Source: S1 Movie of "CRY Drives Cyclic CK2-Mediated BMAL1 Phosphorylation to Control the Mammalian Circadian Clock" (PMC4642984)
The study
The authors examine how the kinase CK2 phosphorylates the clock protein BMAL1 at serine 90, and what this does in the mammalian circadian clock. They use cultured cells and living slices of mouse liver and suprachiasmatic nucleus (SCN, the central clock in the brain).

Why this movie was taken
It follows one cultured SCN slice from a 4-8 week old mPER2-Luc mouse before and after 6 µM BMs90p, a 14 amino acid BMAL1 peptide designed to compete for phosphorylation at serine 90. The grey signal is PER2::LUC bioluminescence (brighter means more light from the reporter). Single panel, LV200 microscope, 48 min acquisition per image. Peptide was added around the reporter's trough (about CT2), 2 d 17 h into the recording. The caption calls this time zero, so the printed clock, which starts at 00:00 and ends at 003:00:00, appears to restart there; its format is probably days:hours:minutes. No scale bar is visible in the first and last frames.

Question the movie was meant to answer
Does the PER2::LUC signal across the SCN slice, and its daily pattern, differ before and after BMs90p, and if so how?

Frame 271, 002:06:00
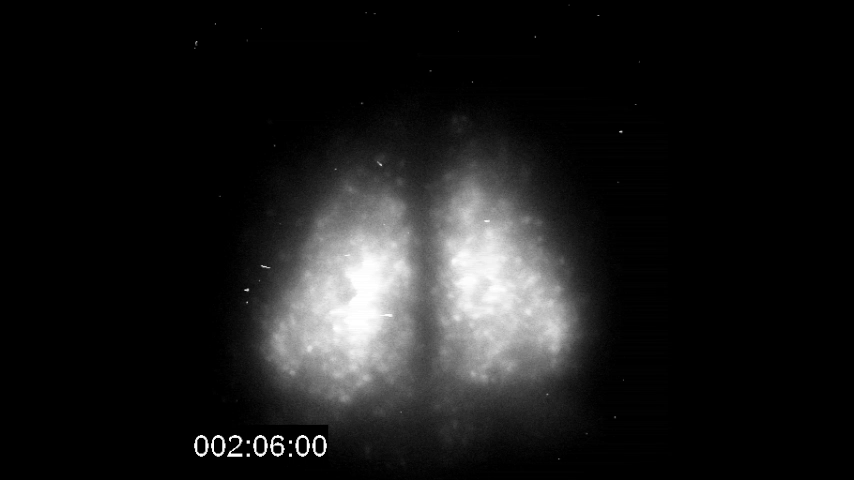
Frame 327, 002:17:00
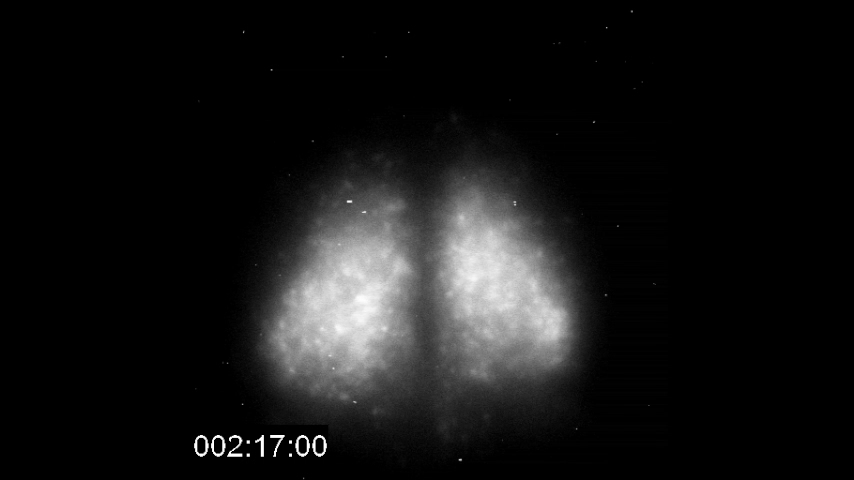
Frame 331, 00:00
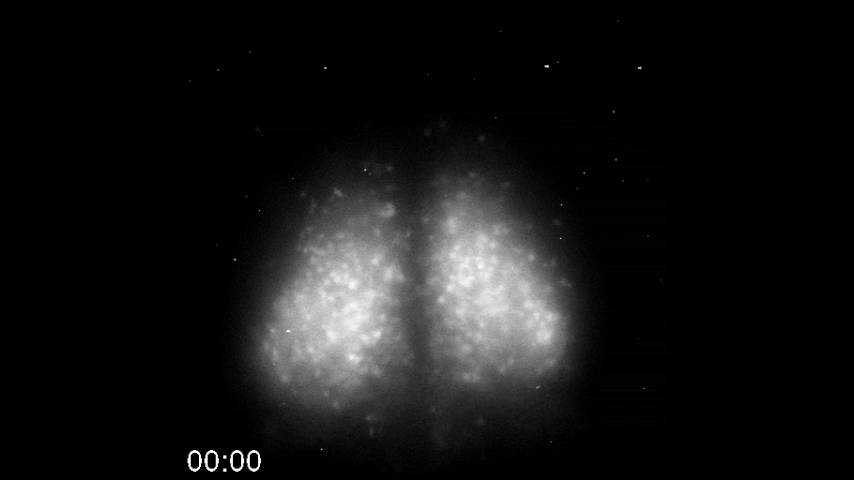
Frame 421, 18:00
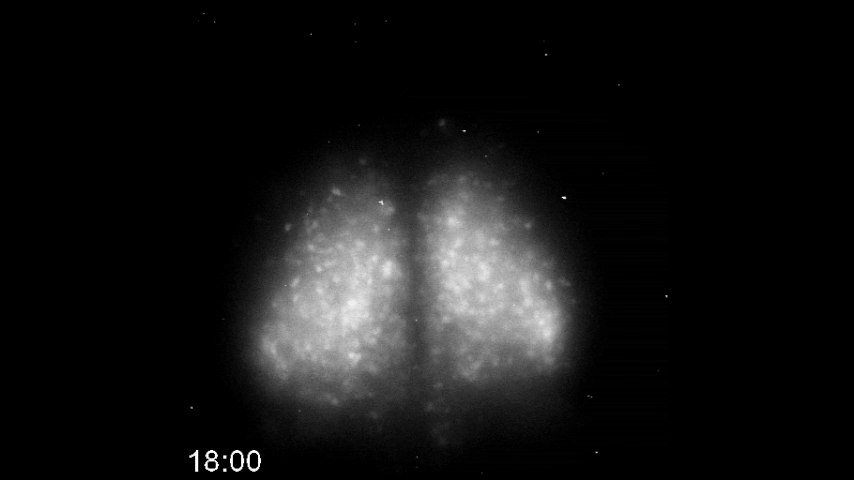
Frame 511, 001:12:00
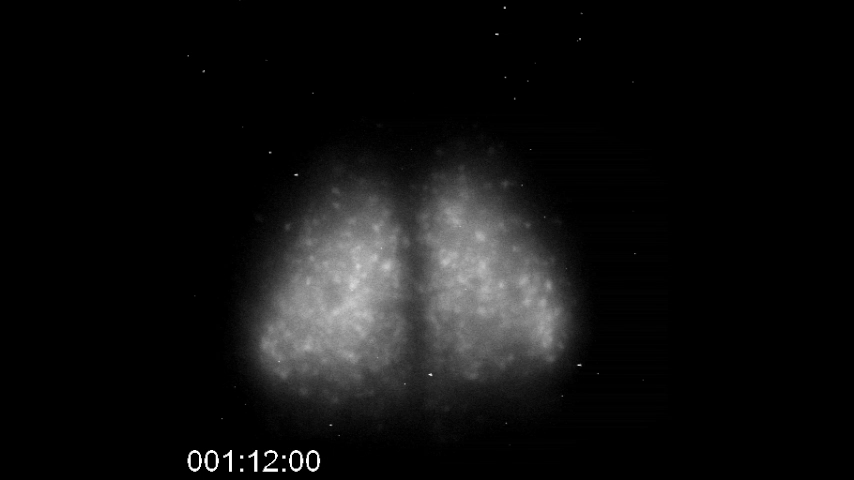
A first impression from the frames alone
The phase split may arise at addition itself: most of the tissue advances while the corner appears to delay. Frames: before peptide the corner crests only about 2-3 h after most tissue (about 57-58 h versus 55 h). After addition most tissue peaks early, at about 9-10 h, roughly 20 h after its last peak. The corner is still bright at 18 h and single cells in it peak at about 20-24 h, roughly 28-32 h after the corner's last crest if no recording time is missing. Knowledge: one stimulus can advance some oscillators and delay others when they are at different points of their cycle. Inference: handling or peptide may have met cells on either side of such a breakpoint, making the split an abrupt differential reset rather than slow drift from weak BMAL1 drive.

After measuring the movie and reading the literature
Late corner predates the peptide, no split reset
In one brain-clock slice, an outer corner that peaks a few hours late had already fallen behind before the peptide was added, and its next peak came after a normal-length cycle and not after the long delay proposed.

The tests that would settle this claim cannot be run: there is no vehicle movie, no addition at another phase, and no clean single-cell tracking across a refocused splice. S4 Fig could not be opened. What can be tested, in one slice, goes against the reader's split reset.

The reader saw something real. Raw signal peaks about 21 h apart in most tissue, the right outer lower corner stays bright to about 18 h, and one corner spot takes 29-30 h between crests. But light falls steeply through the recording, tissue brightens in the first hours after addition, and the corner lies in its neighbours' haze.

With frames registered and the baseline removed on each side of the splice, 8 of 8 corner blocks took 22.8-25.9 h from their last untreated to their first treated crest; over all six analyses the range was 22.7-26.7 h, and 0 of 8 reached the proposed 28 h. Only 2 of 361 blocks across the slice did, neither in the corner. The method recovered imposed delays of up to 6 h.

The lag came first. All 8 corner blocks were already more than 1 h late at the last untreated crest; the median lag grew from 0.3 h at the first trough to 3.0 and then 4.2 h before addition, and was 5.9, 5.5 and 3.3 h afterwards. Against its own extrapolated rhythm the corner came early, not late, in 6 of 6 analyses and 19 of 20 fits.

Some measurements go the other way. The corner's step exceeded that of the upper tissue by 0.5-0.9 h with one detrending and by 2.7 h (interval 1.2 to 3.8 h) with another, so the lag did widen across addition. Signal to noise afterwards is low. I also tested whether addition pulled regions together: it did not, the spread going from 1.65 to 1.91 h.

The paper reports no evident phase shift, and its 24 traces already show staggered timing before the arrow. Late lateral regions and peak ranges near 7 h are known from untreated adult slices. Medium exchange can advance or delay Per2 rhythms depending on phase, so the idea was reasonable.

I put a lag that predates the peptide at about 70%, unequal shifts of the same sign at 15%, and an opposite-sign reset at 7%. The cause of the lag is untested.

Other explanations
1) Opposite-sign reset (bulk advances, corner delays). FOR: one spot with a 29-30 h step; adult Per2 rhythms advance to medium exchange at CT0-6 and delay at CT6-12 and CT18-24, so it is plausible beforehand. AGAINST: 0 of 8 blocks step 28 h or more; the corner is earlier than its own extrapolation in 6 of 6 analyses. An unrecorded gap would move all regions equally, so it cannot create the difference, though it would turn the small advances into smaller advances or delays. About 0.07.
2) Unequal reset of the same sign (bulk advances a little more than the corner). FOR: corner step 2.7 h longer with cubic detrending. AGAINST: 0.5-0.9 h with quadratic; the same drift was under way before. About 0.15.
3) Convergent pull of the corner back to the group. FOR: interval falls with phase, rho -0.35 with last crest and -0.31 with the crest before. AGAINST: spread did not narrow (SD 1.65 to 1.91 h) and lag did not shrink at the first treated crest. About 0.08.
4) Focus and splice artefact: affects spot contrast, but cannot make the lag before addition.

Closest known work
Nearest: PMC3017566 (passages opened): adult PER2::LUC SCN slices; late lateral region in rostral slices, ROI peak range 6.7 h, phases largely kept over three cycles with some change in central slices, no regional period difference. Same: a late lateral group hours behind the rest without treatment. Left as new: only that in this one slice the lag grew by about 4 h over the untreated cycles and on one side (left corner 56.2 h).
PMC6170461 (passages opened): whole-slice phase shifts of adult Per2 rhythms to medium exchange; advance at CT0-6, delay at CT6-12 and CT18-24. Makes the reader's idea plausible; not regional.
PMC3162606 (passages opened): rat Per2 phase wave, about 5 h maximum difference.
PMC5557852 (passages opened): regional oscillators in horizontal slices.
A search on CK2/BMAL1 Ser90 with SCN desynchrony returned no other matching paper.

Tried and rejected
Raw crest times: biased by baseline and haze. Free-period fits with several haze factors, windows and detrendings. Breakpoint search (scatter): a continuous trend and no visible jump, but partly regression to the mean because shift uses the same fit; with measured intervals the trend weakens to rho -0.35. Convergence: not supported, SD 1.65 to 1.91 h. Single-spot contrast: only 2-4 usable corner spots, one clear 29-30 h step, the other 2-spot medians 24-26.5 h, sensitive to surround and refocus. Tests that could not be run: vehicle or scrambled-peptide movie, addition at other phases, cell-resolved phase shifts, S4A traces.

